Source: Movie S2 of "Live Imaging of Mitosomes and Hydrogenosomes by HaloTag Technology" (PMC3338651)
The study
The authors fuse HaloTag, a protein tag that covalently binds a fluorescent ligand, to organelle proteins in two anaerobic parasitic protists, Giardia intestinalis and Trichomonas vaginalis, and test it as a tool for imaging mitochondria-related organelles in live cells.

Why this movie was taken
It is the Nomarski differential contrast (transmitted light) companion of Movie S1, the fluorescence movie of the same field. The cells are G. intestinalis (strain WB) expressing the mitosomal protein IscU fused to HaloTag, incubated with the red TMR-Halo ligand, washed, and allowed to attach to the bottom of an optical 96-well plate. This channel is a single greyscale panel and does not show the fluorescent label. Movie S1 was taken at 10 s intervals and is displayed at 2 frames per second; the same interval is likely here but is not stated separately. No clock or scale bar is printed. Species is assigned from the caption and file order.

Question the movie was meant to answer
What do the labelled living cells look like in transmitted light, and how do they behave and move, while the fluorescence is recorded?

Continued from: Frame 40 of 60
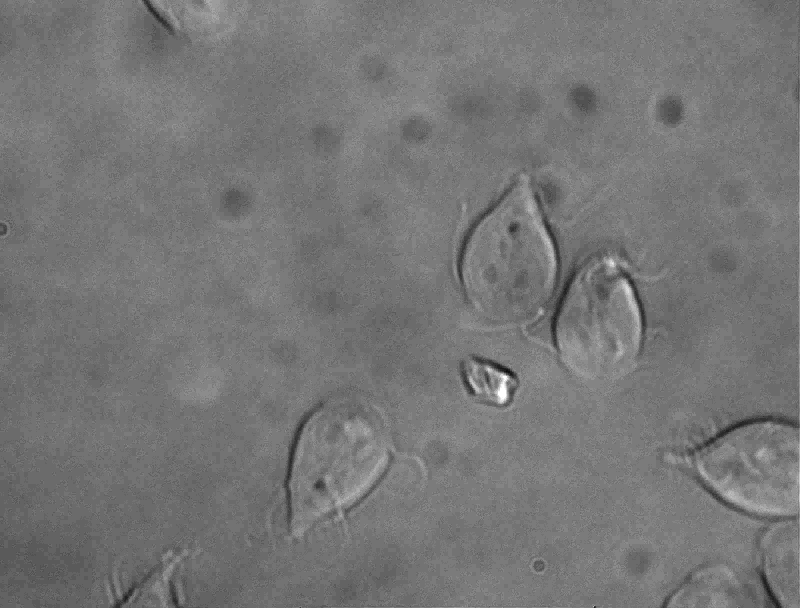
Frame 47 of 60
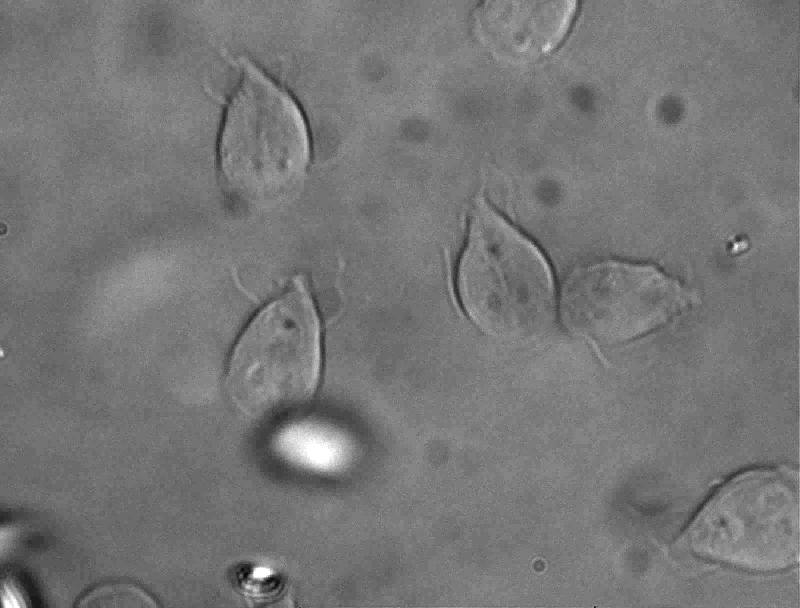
The loosely held neighbour makes a half-circle on its disc, while the central trophozoite rocks and reverses without letting go. The neighbour's tail and dark body sweep roughly 190° in one sense over probably 70 s, pausing partway, while the cell drifts less than a body length. That fits a disc still touching the plate but slipping under flagellar thrust.

The central cell swings about 45° in its usual sense, back by nearly 50° within 10 s, then almost 30° forward again. Its presumed nuclei turn with the body and shift only slightly, so this too is pivoting about the disc. The backward swing shows that no simple one-way ratchet drives the turning, and changing flagellar thrust is a likelier motor. Yet the cell still ends about 25° further round in the sense of all its earlier large pivots, so a bias in that direction persists.

A third cell, if it is one individual throughout, also turns in the neighbour's sense. The newcomer beside the central cell left within about 10 s; another now touches its flank, grip unknown. The bright, defocused body over the neighbour's front, probably a swimmer above it, has not visibly dislodged it.

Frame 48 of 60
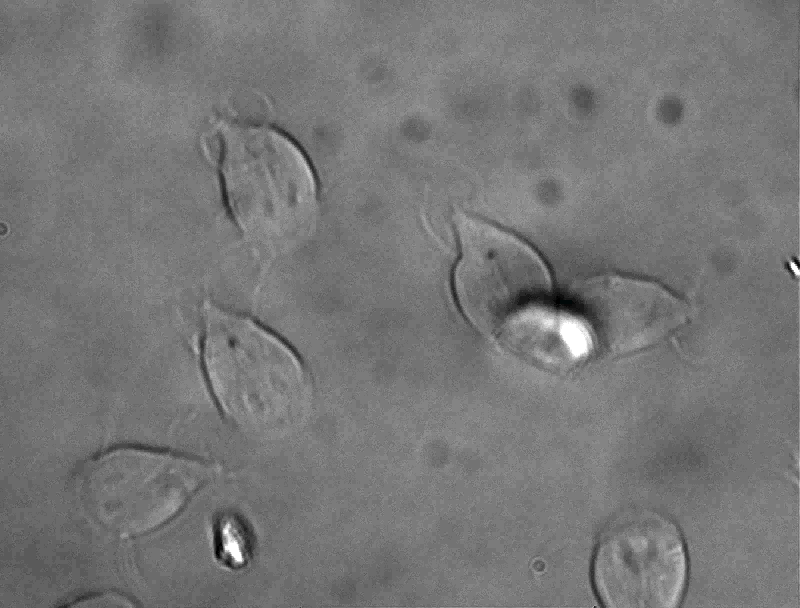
The neighbour keeps slipping around a disc that stays in contact: over probably 10 s its tail and posterior dark body swing together by about 45°, while its front shifts only slightly. The swimmer over that front has gone and the cell remains in place, so the overlap did not dislodge it.

The central trophozoite still holds. Its dark body barely moves as its tail swings the same way, leaving a concave bend along one flank, so caudal flexion probably contributes more than whole-body rotation. Another trophozoite now covers its nuclear region, so a small disc slip cannot be excluded. That cell has a glaring side but visible internal detail, and is probably tilted close above the plate, with its disc unsealed.

The cell touching the central one's flank keeps roughly its place and heading, the first hint that it grips. The third cell, if the same individual, has skated forward about a quarter of a body length with its tail blunted and its flagella looped, probably flexed. At the edges, trophozoites have been exchanged or have reoriented too fast to follow.

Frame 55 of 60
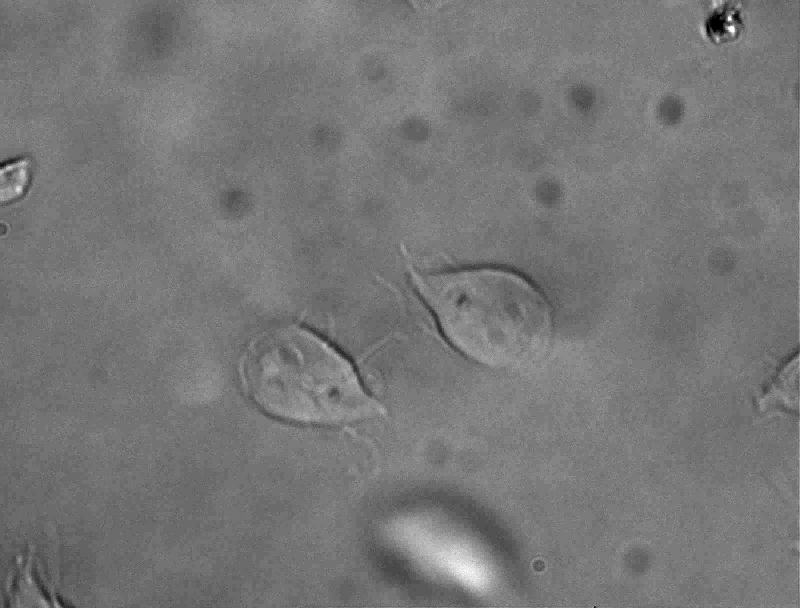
The central trophozoite slips once more and so completes a full turn on its disc, while its neighbour keeps turning in the same sense. The overlying tilted cell leaves without dislodging it. Its tail flexes about 25° one way with the body unturned; then tail, dark body and presumed nuclei swing together by about 40° over probably 20 s, in the sense of its earlier large pivots. It then nearly stops for the last 40 s. Its heading is now within about 10° of the one it began with, yet it got there by a net rotation of one whole circle, its nuclear region having stayed within a small part of a body length in each step. A disc that repeatedly slips and regrips in mainly one direction fits this better than random rocking.

The neighbour's tail and posterior dark body sweep about 210° over probably 70 s. Alternating large and small steps fit stick-slip under flagellar thrust, as its presumed nuclear region drifts well under half a body length. Its tail briefly becomes blunt and bright, then extends again, probably a transient caudal flexion.

The third cell probably skates off, anterior leading, at about a body length per 10 s in its faster steps; it seems to glide with the disc unsealed. The flank contact was soon lost, so my hint that it gripped was wrong. As visitors leave, these two remain the persistent holders.

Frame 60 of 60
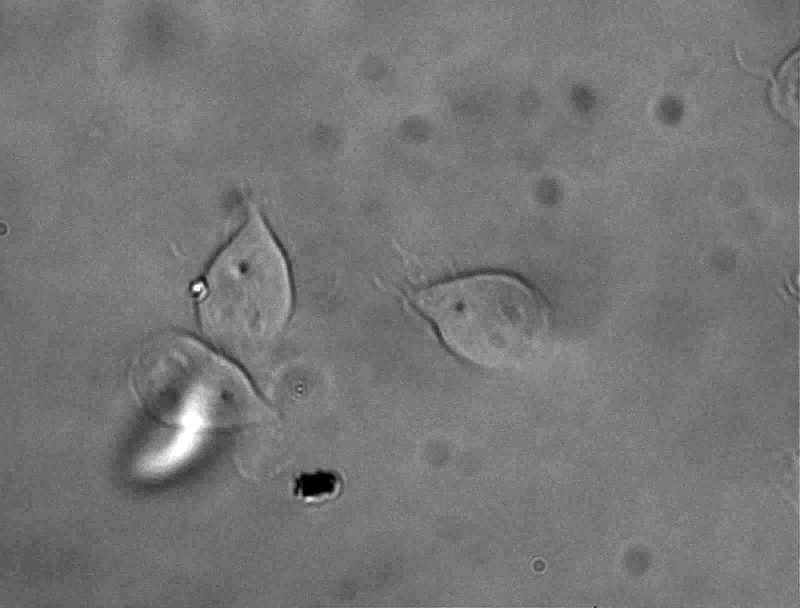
The central trophozoite keeps its disc grip to the end, while its neighbour turns both ways and then slides. Over probably 50 s the central cell's presumed nuclei and front barely move; its tail rocks slightly as the flagella reposition. The neighbour's tail sweeps roughly 50° one way in 10 s, then about 60° back over 20 s. My description of it turning persistently in one sense therefore holds only for the earlier interval; changing flagellar thrust probably sets the direction.

The neighbour also shifts, front leading, by over half a body length, most of it in the last 10 s. Its disc is probably skating unsealed, though a newcomer now touching its front half may have pushed it. That newcomer, probably the defocused cell seen 10 s earlier with a similar speck on its flank, has come down toward the plate, but whether it grips is unknown. Other visitors come and go within 10–20 s, so lasting attachment remains the exception here.

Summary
*Giardia* trophozoites move between swimming and gripping a surface with the ventral disc, while their flagella supply thrust. Over probably 590 s, most cells here were visitors, skating, tilting or leaving within 10–20 s. Some held longer: a tail-down edge cell left by about 180 s after holding for over a minute, and another edge cell, followed by its labelled spots in Movie S1, probably held, resettled and finally skated inward, so attachment is reversible.

One central trophozoite stayed throughout and turned one full circle. It crept about 25° up to 130 s, then pivoted about 75° by 150 s, 70° between 200 and 210 s, 65° between 230 and 240 s, 30° near 350–360 s and 40° near 480–500 s. All these large pivots had the same sense; backward swings, of about 12° and nearly 50°, were brief. It held nearly still to the end, back at its starting heading. Its presumed nuclei shifted far less than its tail in each pivot, so the disc probably rotated against the plate and regripped.

A more loosely held neighbour swivelled about four and a half net turns in that same sense by the shortest route between frames, with reversals of about 50°, and slid forward in the last 10 s. Its bright anterior patch and posterior dark body suggest one individual throughout.

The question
The movie answers it partly. It clearly shows living trophozoites with teardrop outlines and moving flagella (frames 1, 13, 40), side-on or tilted cells off the plate (13, 21) and brief visits by many others. Apparent holding includes pivoting (14–16, 21–22, 24–25, 36–37, 49–51) and then stillness (51–60). Movie S1 matches it frame by frame, which supports the 10 s interval, and shows which cells carry label: the central cell, with about ten resolved spots, and both long-held edge cells, but not visibly the swivelling neighbour. Labelled and unlabelled cells thus both stay and turn, which argues against gross damage, though the numbers are tiny and there is no untagged or ligand-free control. The central cell's spots largely keep their arrangement through its full turn, agreeing with the steady mitosomes described elsewhere, where a cell has 40–50 (PMC5377515); probably only some are resolved here. With no scale bar, absolute speeds are unavailable, and flagellar beating and fast swimming are undersampled.

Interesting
First, the central cell repeatedly pivoted about its nuclear region without leaving. In other work, skimming cells keep the disc rim close to the surface while the bare area lifts (PMC3150270), so partial release might let the disc slip rotationally. I am confident of the pivoting, less of its mechanism; pushes are possible. Interference reflection or TIRF imaging at high frame rate would show whether contact persists.

Second, turning was strongly one-sided: the central cell made a full circle, its neighbour several, and a third cell roughly another in frames 43–50, all in one sense, although frames 28–31, 38–39, 44–45 and 55–56 show short reversals. The spiral disc might bias slip, or flagellar beating might be uneven; anterior flagella have been proposed to drive rotation (PMC3150270). Three cells cannot separate these. Tracking many isolated cells, with and without knockdown of flagellar motility proteins, would test it.

Third, several trophozoites carry one compact posterior dark body (frames 1, 22, 40, 60), which turns with the cell. It could be a vacuole, storage granule or dense inclusion. Its presence is clear, its identity unknown. Lipid and acidic-compartment dyes, correlative electron microscopy and comparison with untagged cells would help.

